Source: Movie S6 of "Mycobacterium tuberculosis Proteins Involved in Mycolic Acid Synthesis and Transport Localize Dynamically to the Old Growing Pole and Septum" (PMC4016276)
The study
The authors fuse Mycobacterium tuberculosis enzymes of mycolic acid synthesis (FAS-II) and a mycolic acid transporter to GFP, express them in Mycobacterium smegmatis, and compare where they are with Wag31, a protein involved in cell wall growth and division.

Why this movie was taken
It is the control with GFP alone, not fused to any enzyme. Live M. smegmatis grow under an agar pad at 37°C. mCherry-Wag31 (red) is made constitutively from a chromosomal copy; GFP (green) is under an acetamide-inducible promoter, with inducer (0.02%) in the pad. Time zero is after about three hours of pre-incubation at 37°C. Left panel: bright field (blue), GFP and mCherry merged. Right panel: same field, GFP and mCherry only. Wide-field fluorescence, one frame per hour, clock 00:00 to 14:00 h. Scale bar 5 µm.

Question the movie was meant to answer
Where in the cells are GFP alone and mCherry-Wag31 as the bacteria grow and divide, and does either distribution change over time?

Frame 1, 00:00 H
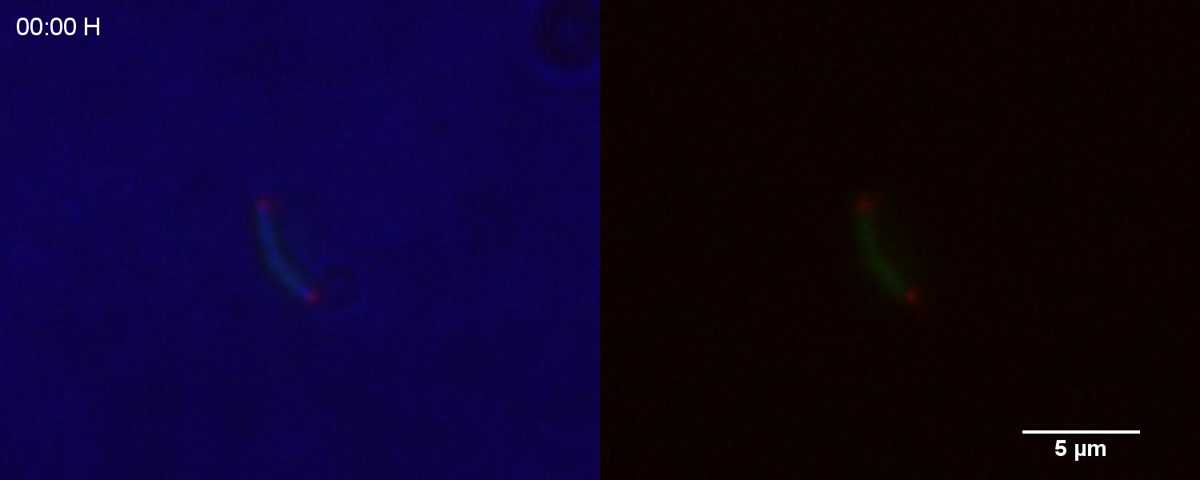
A single *M. smegmatis* rod is about to found a microcolony. Mycobacteria build new wall at their poles rather than along their sides. Wag31, a DivIVA homologue, is known from other work to assemble at the inner membrane of the poles, where it helps direct insertion of peptidoglycan and the outer layers, including mycolic acids. It also gathers at the septum, so each division leaves every daughter with one old pole and one new one; the old pole usually grows faster, because a new pole passes through a slow lag first (PMC6978421). GFP alone has no known partner in this machinery and should diffuse through the cytoplasm. It therefore tests whether a polar or septal pattern seen with the FAS-II fusions comes from the enzymes rather than from the tag or from cell shape.

At present the cell is a gently curved rod about 5 µm long, with mCherry-Wag31 concentrated at each tip and none resolved at midcell. The cell is slightly out of focus, so a weak septal focus could be missed. GFP fills the body between the poles faintly and without obvious clusters, as expected of a free cytoplasmic protein. Its dimness probably reflects early accumulation from the acetamide promoter, with some loss to defocus. One frame cannot show which pole is older or whether either is growing.

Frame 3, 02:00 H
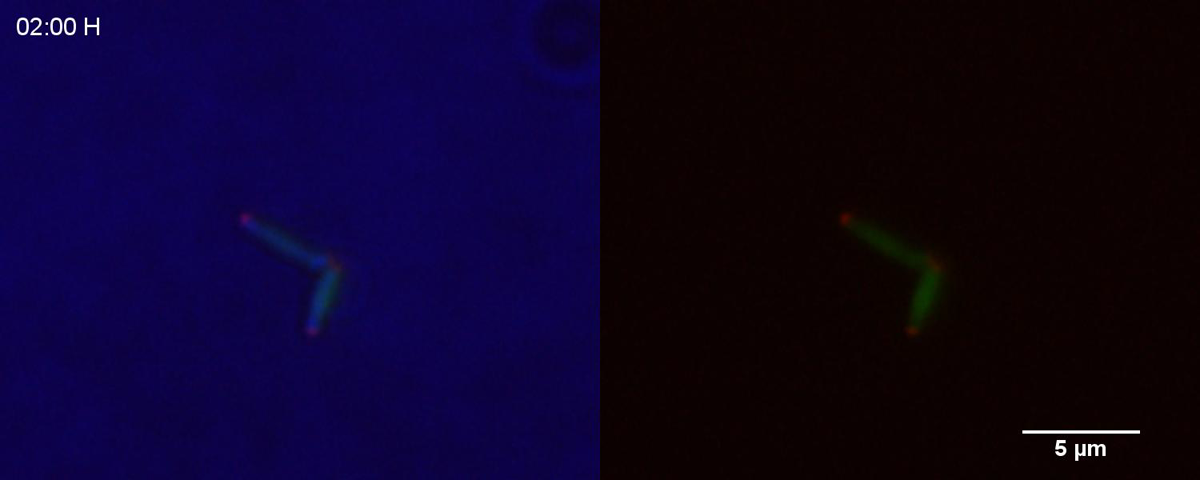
The founder has divided into two unequal sisters, and both are elongating. By 01:00 mCherry-Wag31 has appeared at an off-centre junction where the rod bends. By 02:00 the bend has sharpened to roughly a right angle and the Wag31 there looks broader, probably covering two adjoining new poles. In other work Wag31 reaches the septum late in division, on average about 70 minutes before its focus splits in two (PMC10714820), so the septum was probably already under way at 00:00 without a visible focus. The bend fits mycobacterial V-snapping, in which the outer wall tears on one side within milliseconds and leaves a hinge (PMC4999543), though hourly frames cannot time the tear.

Combined length rises from about 5 to 7 µm, while Wag31 stays at both outer tips. The longer sister adds somewhat more length, but which poles grow is unresolved.

GFP increases by 01:00, consistent with induction, and remains diffuse, with no enrichment at tips or junction. By 02:00 the longer sister has dimmed by about a quarter while the shorter has not, leaving the shorter about 1.7 times brighter. Since free GFP should equilibrate within seconds, their cytoplasms are probably separate; dilution by the longer sister's faster growth could explain the dimming, unless focus differs.

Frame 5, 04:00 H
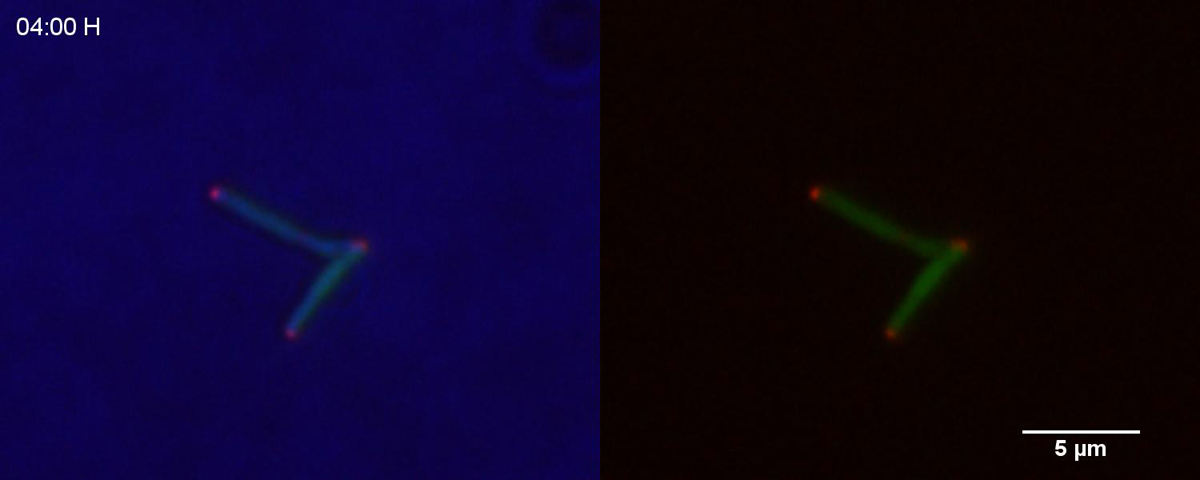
Both sisters keep elongating, and the longer one is probably preparing its next division. It grows from about 4.3 to 6.5 µm and the shorter from about 2.9 to 4.8 µm. The amounts added are similar, so the shorter sister grows more relative to its size. At 03:00 the Wag31 at the junction resolves into two foci, supporting the earlier reading of two adjoining new poles. The sisters remain in contact there as their angle closes to roughly 70°, perhaps as growth pushes against the hinge and agar.

By 04:00 a faint Wag31 spot has appeared inside the longer sister, at a slight kink about 60% of the way from its outer, old pole. GFP dips by about a quarter at the same place, where it was continuous at 03:00, so a septum is probably already narrowing the cytoplasm. Its offset toward the new pole would fit faster old-pole growth, but does not prove it. The shorter sister shows no such spot.

Elsewhere GFP stays diffuse, without gathering where Wag31 does. The shorter sister remains brighter, which strengthens the case for separate cytoplasms.

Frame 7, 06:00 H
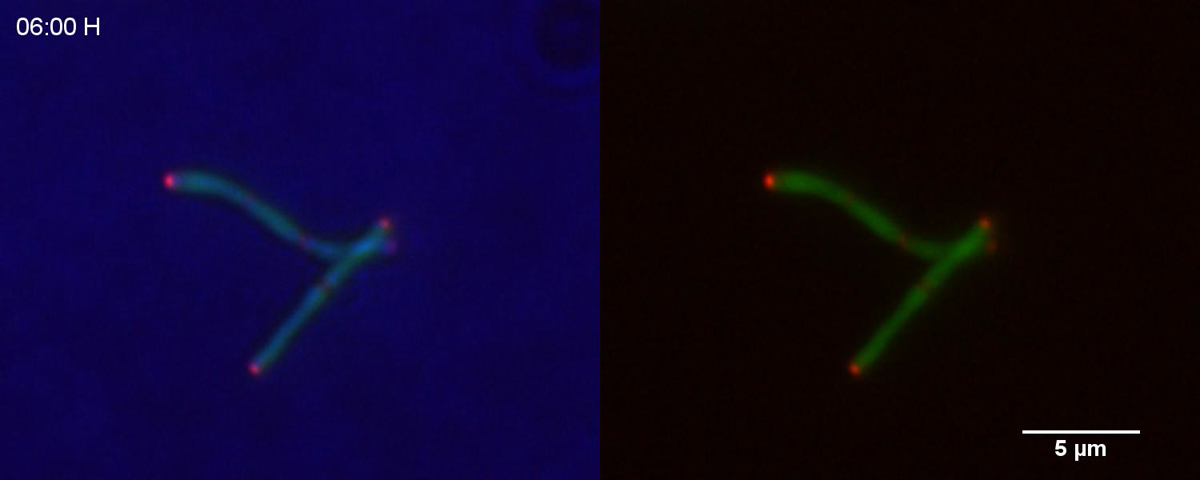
Both sisters are probably now preparing to divide. In the longer one, the faint mCherry-Wag31 spot from 04:00 persists and strengthens as the GFP dip there deepens to about half, as expected if a septum is narrowing or partitioning the cytoplasm. The shorter sister gains a weaker spot near midcell, barely detectable at 05:00. A still fainter spot nearer the longer sister's old pole might be an early next division site. No new cell separation is visible.

Growth continues: the longer sister reaches about 10 µm and the shorter about 8 µm. If the longer sister's Wag31 spot marks a fixed wall site, its old-pole side adds about 2.3 µm and its new-pole side about 1.4 µm. This supports faster but not exclusive old-pole growth, with a new pole some five hours old probably past its slow lag, which in other work averages about 3 h (PMC6978421). Wag31 at the two outer old poles is now two to four times brighter than at 02:00, so more reporter is gathering where it already sat, though focus may contribute. The two new-pole foci are now clearly apart, probably because the sisters have slid across each other.

GFP remains cytoplasmic; brightness where the cells cross is probably overlap. The sisters are now similarly bright, and both were dimmer at 05:00, so the earlier brightness difference is weaker evidence for separate cytoplasms.

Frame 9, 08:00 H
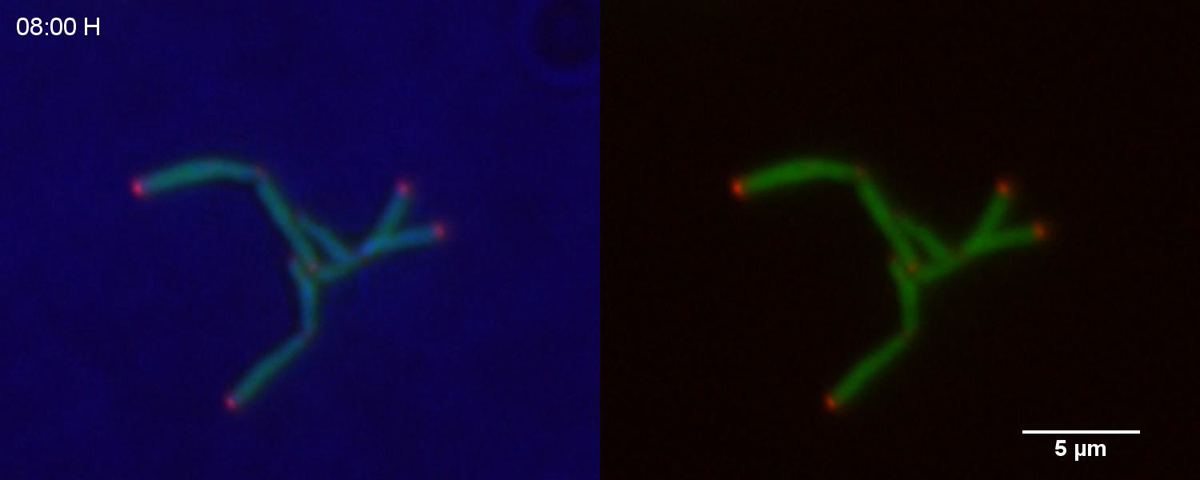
Division now catches up with growth. In the longer sister, the septum marked by mCherry-Wag31 has parted by 07:00, and the two new ends lie side by side. The shorter sister follows by 08:00, splitting at its own midcell Wag31 spot, so the order of separation matches the order in which Wag31 appeared.

Both old-pole halves also bend sharply, the longer sister's by 07:00 at its faint 06:00 spot, which supports that spot as a next division site. The shorter sister's bends by 08:00 where GFP had thinned at 07:00. These are probably V-snaps, making at least four separate cells and probably six. The two new-pole halves also bend where they cross, but overlap hides whether they have divided. Septa evidently form before previous daughters part.

Wag31 is strongest at the four outer poles and weak at newly exposed ends, suggesting gradual build-up as poles mature. Total length rises from about 18 to 29 µm, so growth continues through division. GFP remains diffuse, with no gathering at poles or junctions.

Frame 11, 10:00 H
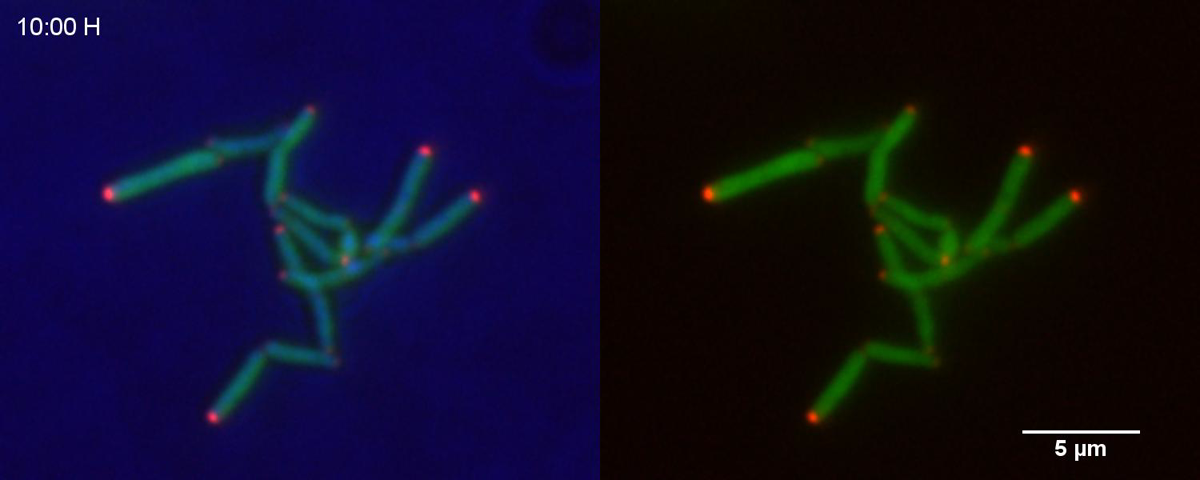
Divisions are now staggered across the lineage. By 09:00 the cell at one founder pole shows a notch; by 10:00 its two ends lie side by side, each with faint mCherry-Wag31. Its inner neighbour snaps by 09:00, and the cell at the opposite founder pole bends sharply between 09:00 and 10:00. Paired Wag31 foci near the crossing suggest that the new-pole halves, unresolved at 08:00, have also divided. At least ten compartments are likely, though overlap prevents a firm count.

Wag31 is brightest at the founder poles and first-division poles, intermediate at several poles from about 07:00–08:00, and faint at the newest junctions, strengthening the case for build-up with pole age. One younger pole now projects past its sister as its cell lengthens, probably by growth there, though sliding could contribute.

GFP stays diffuse; the bright Wag31 spot among crossing cells lies over GFP-filled bodies. A sharp brightness step at the notched division supports separate cytoplasms.

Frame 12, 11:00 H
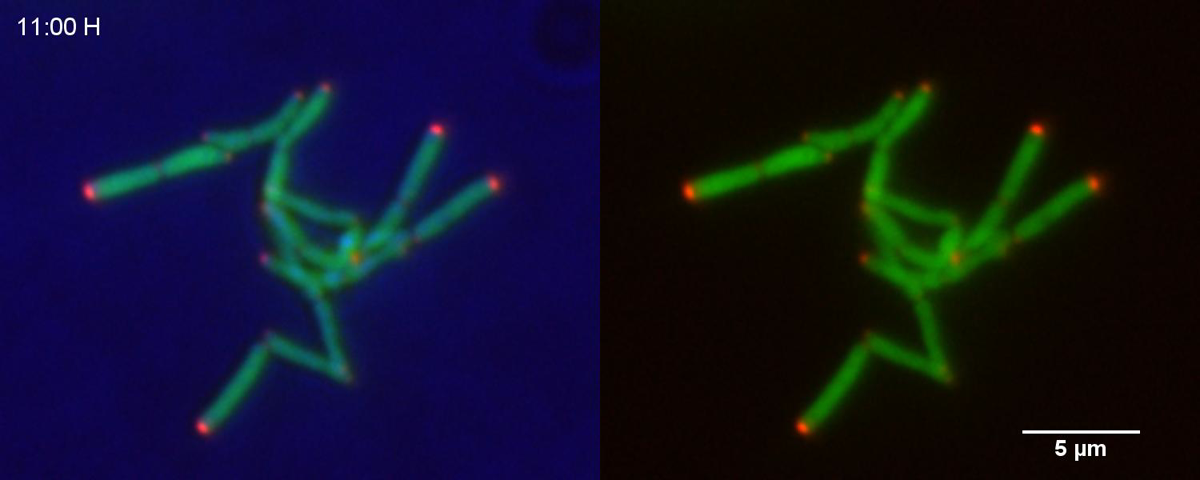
Septum formation is again running close behind separation. The cell at one founder pole, whose inner end parted from its neighbour only by 10:00, has lengthened from about 5 to 6 µm and now shows a midcell notch with faint mCherry-Wag31, probably its next septum. A faint Wag31 spot in the cell behind one first-division pole, present at 10:00, now sits at a clearer narrowing and probably marks another.

The notched cell's inner neighbour has pushed a Wag31-tipped end out alongside its own snapped sister, so both facing poles now project, consistent with growth at young poles. At the opposite founder pole, the cell and its neighbour each gain nearly 1 µm and fold into a tighter zigzag, still touching at their ends. Growth and sliding cannot be separated among the crossing cells.

Wag31 remains strongest at the oldest poles. GFP fills the bodies without marking poles; its dips at the notches fit narrowing or separated cytoplasm, and its brighter patches lie where cells overlap.

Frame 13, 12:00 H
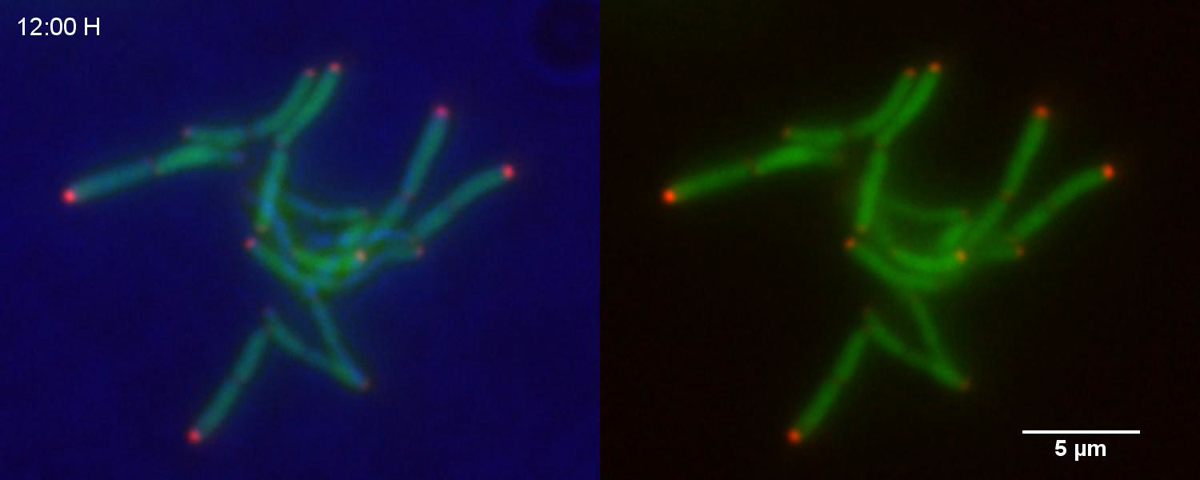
Several septa made earlier are now separating, and the next round is already forming. At the founder-pole cell notched at 11:00, the faint mCherry-Wag31 splits into two offset foci, so the halves have probably parted and each has a Wag31-marked new pole. Behind one first-division pole, a Wag31-tipped end now projects beside the narrowing, suggesting that this cell has divided too; its outer part is narrowing again with a trace of Wag31. Behind the other first-division pole, the inner end of the outer cell carries a clearer Wag31 spot, probably another septum.

Among the inner cells, the notched cell's neighbour and that neighbour's sister each show a narrowing with little GFP and faint Wag31, probably septa. The opposite founder-pole cell grows from about 4.6 to 6 µm and its GFP dips by about a quarter at midcell beside a trace of Wag31, probably its next septum. This cell and its neighbour fold more tightly, probably because elongation pushes against their shared contact.

Wag31 stays strongest at the four oldest poles. GFP remains diffuse; because some crossing cells look out of focus, its general dimming does not show loss of expression.

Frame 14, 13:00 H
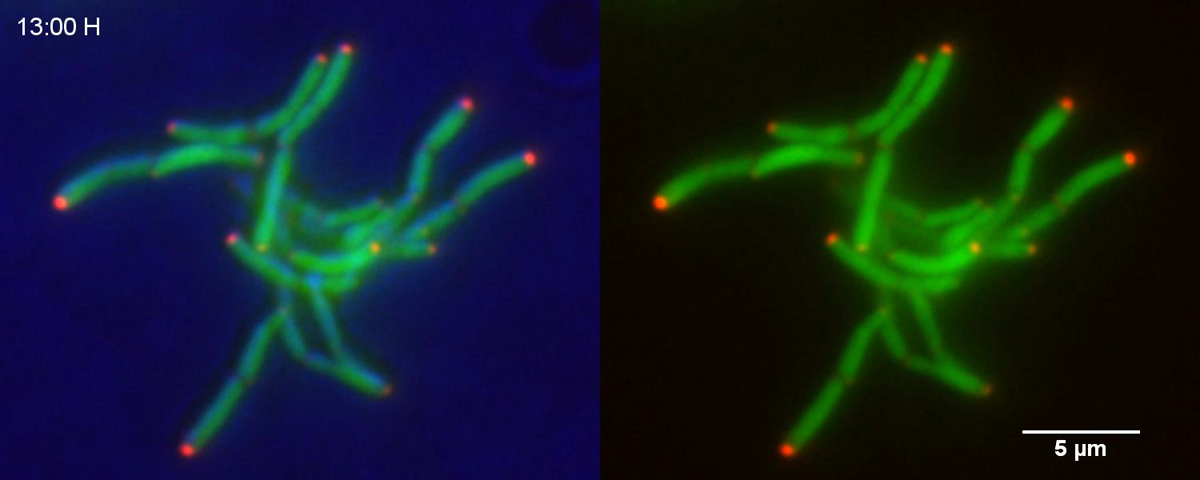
The next round of septation is spreading through the older-pole cells and probably ending in separation. One cell behind an old pole, straight and unmarked at 12:00, now bends sharply at a GFP dip with faint mCherry-Wag31. This fits a V-snap into two short cells, so a septum can become visible and bend within one frame interval. Its neighbouring old-pole cell shows two offset Wag31 spots at its narrowing, suggesting its halves have parted too. The opposite founder-pole cell reaches about 7 µm, and at the 12:00 site its faint Wag31 is now two spots about 0.7 µm apart and offset across the rod, with GFP dipping between them. Its halves are therefore probably parting as well.

In that cell's folded neighbourhood, a Wag31-tipped pole now extends beyond the contact where two cells met, probably by growth plus sliding. Several younger poles carry clearer Wag31, but sharper focus may contribute.

GFP brightens broadly, supporting the view that its 12:00 dimness was not lost expression, and still fills the cytoplasm without following Wag31.

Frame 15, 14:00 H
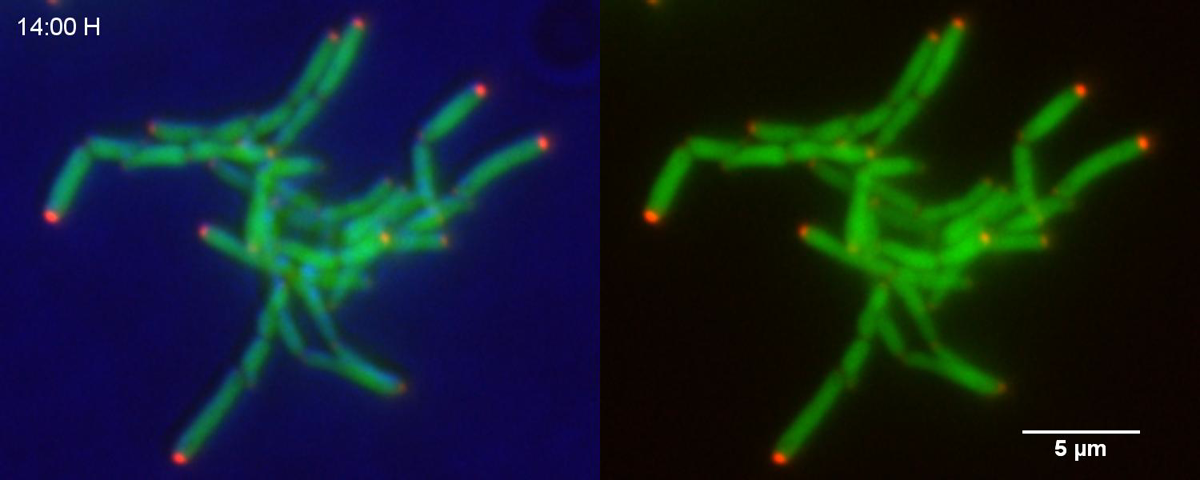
Division continues to the end of the movie. The founder-pole cell that parted from its sister by 12:00 now bends sharply at midcell, where mCherry-Wag31 was only a trace at 13:00, so it has probably V-snapped within about two hours of its previous division. The inner daughter of that earlier split has a dark gap with faint Wag31, and is probably dividing too.

At the opposite founder pole, the two ends already offset at 13:00 stay apart, supporting separation, and the outer half lengthens from about 3.9 to 4.5 µm. The inner half gains its own GFP dip with faint Wag31, absent an hour earlier and probably its next septum. The snapped cell behind one first-division pole folds further as its outer half elongates. Crossing cells remain too overlapped for a reliable count.

Across 14 hours, Wag31 repeatedly marks septa, persists and brightens at the resulting poles, and remains strongest at the oldest ones. GFP keeps accumulating: the outer founder-pole cell is about four times brighter than at 04:00, so synthesis has outpaced dilution by growth. It stays cytoplasmic throughout, interrupted only at divisions. Neither the tag nor the rod shape therefore produces a polar or septal pattern by itself.

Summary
*M. smegmatis* elongates from its poles and divides at septa that become its daughters' new poles. In other work, Wag31 helps organise wall insertion at the poles. Here mCherry-Wag31 marked both founder tips at 00:00 and an off-centre junction by 01:00, which bent to roughly a right angle by 02:00, consistent with V-snapping. The two unequal sisters elongated, and Wag31 appeared inside the longer one at 04:00, with a GFP dip at the same place, and in the shorter at 05:00–06:00. They separated in that order, by 07:00 and 08:00. Further kinks by 08:00 suggested that new septa form before previous daughters part. Divisions were then staggered, giving probably ten or more compartments by 10:00, and new septa and bends continued to 14:00, with too much overlap to count. Total cell length doubled about every 3 h from 02:00 to 08:00. Wag31 persisted and brightened at the poles left by division and was brightest at the four oldest. GFP rose about fourfold in an outer cell between 04:00 and 14:00, so induced synthesis outpaced dilution. Its temporary dips at 02:00, 05:00 and 12:00 are probably partly focus. It stayed spread through the cell bodies.

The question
The movie answers this clearly at wide-field, hourly resolution. GFP alone fills the cytoplasm without concentrating at poles or septa; its level rises throughout, but its pattern changes only where division narrows or partitions cells (04:00, 10:00, 14:00). mCherry-Wag31 marks both poles at 00:00, then division sites and the poles they produce (01:00–08:00). Its sites therefore change with the division cycle. Its amount per pole also rises: the founder poles brighten at least four- to fivefold by 10:00, and poles made later start faint and brighten over hours, leaving the founder and first-division poles brightest at 10:00–14:00. These brightest foci approach or reach the display limit from about 09:00, so they cannot be ranked among themselves. Isolated outer cells give the best evidence; overlap weakens it in the centre. GFP and rod shape alone do not create a Wag31-like pattern, but this control cannot show where the enzymes reside.

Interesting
1. Poles appear to accumulate Wag31 with age. One pole exposed by a division at 07:00 brightens about fivefold by 14:00. Other work found the same slow build-up at new poles, with a time constant of 2.4 h, partly by transfer from old poles, whose total stayed roughly constant (PMC6978421). Here the founder poles brighten too, so part of the rise may be a growing supply of the constitutive reporter, or focus. I am confident of the ranking, less of the cause and of any link to growth capacity. Natively expressed tagged Wag31, lineage-resolved intensities and fluorescent D-amino acids would test this.

2. The longer sister's old-pole side added about 2.3 µm between 04:00 and 06:00, and its new-pole side about 1.4 µm. The new pole, three to five hours old by then, may have passed the slow lag that averages about 3 h in other work (PMC6978421). Confidence is moderate, because it is one cell and the Wag31 spot is assumed to be fixed. Pulse-chase wall labelling would test it.

3. GFP brightness steps or dips sometimes mark divisions whose halves still touch (09:00–10:00), and new bends appear before earlier daughters part. Cytoplasms may separate well before the outer wall breaks, which in this species takes only milliseconds (PMC4999543). I am moderately sure, as overlap and focus could mislead. Bleaching GFP on one side, with a membrane dye and minute-scale imaging, would time both steps.

